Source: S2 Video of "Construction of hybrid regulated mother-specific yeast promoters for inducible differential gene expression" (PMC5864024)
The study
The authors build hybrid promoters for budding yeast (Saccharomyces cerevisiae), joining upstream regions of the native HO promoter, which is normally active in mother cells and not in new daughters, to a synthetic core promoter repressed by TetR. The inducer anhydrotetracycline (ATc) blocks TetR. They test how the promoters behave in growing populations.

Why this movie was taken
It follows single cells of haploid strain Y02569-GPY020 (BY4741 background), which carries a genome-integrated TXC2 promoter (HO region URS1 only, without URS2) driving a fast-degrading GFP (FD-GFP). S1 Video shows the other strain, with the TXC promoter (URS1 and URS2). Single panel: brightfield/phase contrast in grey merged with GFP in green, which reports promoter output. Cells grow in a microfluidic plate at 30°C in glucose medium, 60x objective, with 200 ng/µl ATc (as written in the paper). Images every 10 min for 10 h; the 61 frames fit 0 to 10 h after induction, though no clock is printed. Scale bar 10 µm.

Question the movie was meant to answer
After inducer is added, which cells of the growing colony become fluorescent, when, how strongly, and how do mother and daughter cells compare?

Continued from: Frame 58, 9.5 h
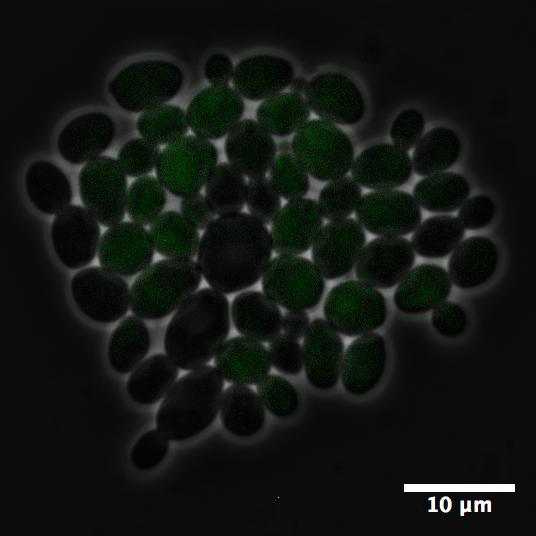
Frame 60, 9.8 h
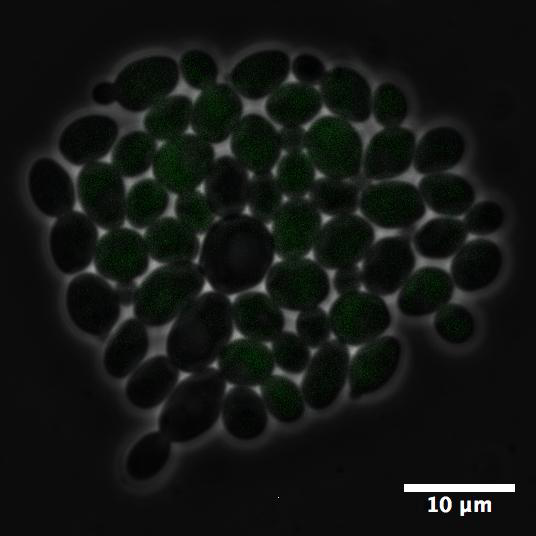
Most bright cells lose FD-GFP while the colony buds, as expected when reporter degradation outpaces synthesis after a pulse. Some of the drop by 9.8 h is probably field-wide dimming, so cells that brighten against it are more convincing. One is the upper mother's third daughter, a long-dim interior cell near the upper group, which gains signal with a small dark neighbour that may be her bud, probably a late-budded activation. The former bud of the lower mother's first daughter, beside the dark lineage, also brightens a little. The upper mother herself keeps fading.

The bud below the lower mother's first daughter now roughly matches its mother, and the colony-edge mother's bud gains slightly too. Neither mother brightens steadily, so reporter entering through the neck still explains this most simply.

A bud emerges from a large upper-edge cell at 9.7 h and enlarges without a pulse, and others grow in nearby crevices. The dark granddaughter of the largest founder stays dark as her outer-pole bud lengthens. Ten hours of inducer have therefore not made TXC2 output uniform.

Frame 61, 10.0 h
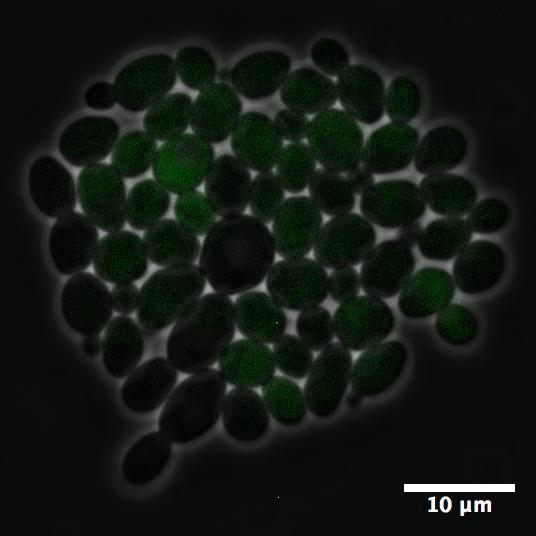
TXC2 fires again in two mother-bud pairs, against a whole-field brightening of roughly 40-50%. The upper mother, brightest at 8.7-8.8 h and fading since, doubles in ten minutes together with the small bud beneath her, with FD-GFP excluded from her vacuole. That bud was first clear only about 0.7 h ago, so this pulse comes earlier in the budded phase than most, unless the bud was hidden at first. The colony-edge mother and her bud also more than double, about 1.5 h after that bud emerged and in the cycle after her previous pulse. Because she now brightens too, fresh synthesis is probably adding to the reporter entering her bud.

The small bud of the lower mother's first daughter also rises beyond the field. The upper mother's third daughter rises only about as much as the field. Dim buds emerge on two outer-edge cells and in several crevices without a pulse. The largest founder, her first daughter, that cell's daughter and the outer-pole bud stay dark.

At 10 h, ATc therefore permits TXC2 output without synchronising it. The mother-biased pulses fit Swi5 and Ash1 acting through URS1, but neither protein is imaged, and some branches still divide almost silently.

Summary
TXC2 output in this yeast colony comes as repeated, unsynchronised pulses rather than steady expression. ATc should release the core promoter from TetR, while URS1 probably sets when each cell transcribes. FD-GFP decays quickly enough for pulses to be seen. Six nearly dark founders brighten faintly, then two mother-bud pairs jump at 1.2-1.3 h and fire strongly again from about 3.5 h. Both rise weakly near 6.0-6.7 h and more clearly at 8.3-8.8 h, and the upper one fires once more at 10.0 h, so their pulses recur about every 2.2-2.5 h, near their budding interval, until the early last one. The third mid-sized mother divides without a strong pulse before firing at 4.8-5.7, about 7.2 and 9.0-9.2 h. The lower end cell, probably born a daughter, brightens modestly near 4.7 h and strongly by 7.0 h. Daughters born in the movie fire from about 6 h.

Most pulses begin in cells with large buds, and the mother then tends to stay brighter. Swi5, which enters the nucleus in anaphase and binds URS1, and Ash1, which is found on nucleosomes flanking those sites [PMC7806131], could explain this, but neither is imaged. The colony reaches about 65 cells and buds. The largest founder pulses weakly once, and her first daughter's branch stays dark.

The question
The movie answers this partly. Cells respond unequally: the first strong FD-GFP appears at 1.2-1.3 h in two of the three mid-sized founders and their buds, the third takes until about 5 h, and the largest founder only roughly doubles her faint signal, with her second bud, at 6.8-7.2 h. As displayed, the brightest cells are the upper mother at about 2.0 and 4.0 h and the third mother at 5.7-5.8 h, though a field-wide brightening at 5.5 h inflates the last; the lower end cell peaks lower at 7.2-7.3 h, and output remains uneven at 10.0 h. Buds match their mothers at first, then usually dim after apparent separation (2.7, 4.7, 5.7 and 8.7 h), while mothers stay brighter for a time. Daughters usually activate later, in their own budded cycle (6.0-6.2, 7.3-8.3 h). The mother bias is therefore real but incomplete. Crowding obscures later pedigrees, and without an uninduced control the movie cannot prove ATc dependence or exact strength.

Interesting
1. Darkness runs in one branch. The largest founder's first daughter, that cell's daughter and their buds keep dividing but stay dark to 10.0 h, while the founder (6.8-7.2 h) and her second daughter (7.2 and 9.2-9.5 h) pulse weakly. The founder and first daughter are also unusually large, about 6-7 µm across. Ageing, altered ploidy, silencing or a reporter defect could contribute. I am confident of the dimness, not of the cause. Recovering this branch for ploidy measurement and reporter sequencing, alongside a constitutive fluorescent control, would separate these.

2. Pulses begin mostly in the late-budded phase, about 1.2-2 h after bud emergence, whereas native HO is transcribed in late G1 [PMC7806131]. Without URS2, Swi5 entry might directly drive transcription, with variable success. Because GFP matures late, transcription must start earlier than the rise, and one pulse at 10.0 h came with a bud only about 0.7 h old, so another budded-phase regulator is possible. I am moderately sure of the timing. Imaging TXC2 RNA with tagged Swi5 and a bud-neck marker, then deleting SWI5 or ASH1, would test it.

3. Late pulses look weaker: the brightest cells at 8.7-10.0 h reach only about half to two thirds of those at 2-6 h. Field-wide steps occur at the same frames here and in S1 Video (up at 5.5 and 10.0 h, down near 7.3-7.5 h), so imaging contributes. Yet the brightest cells in S1, which carries URS1 and URS2, stay bright to 10 h, so a shared imaging decline does not easily explain the difference. Promoter fatigue without URS2, local ATc loss or chance between lineages remain possible, and confidence is low. Replicate colonies, fresh ATc and a constitutive reporter would distinguish them.

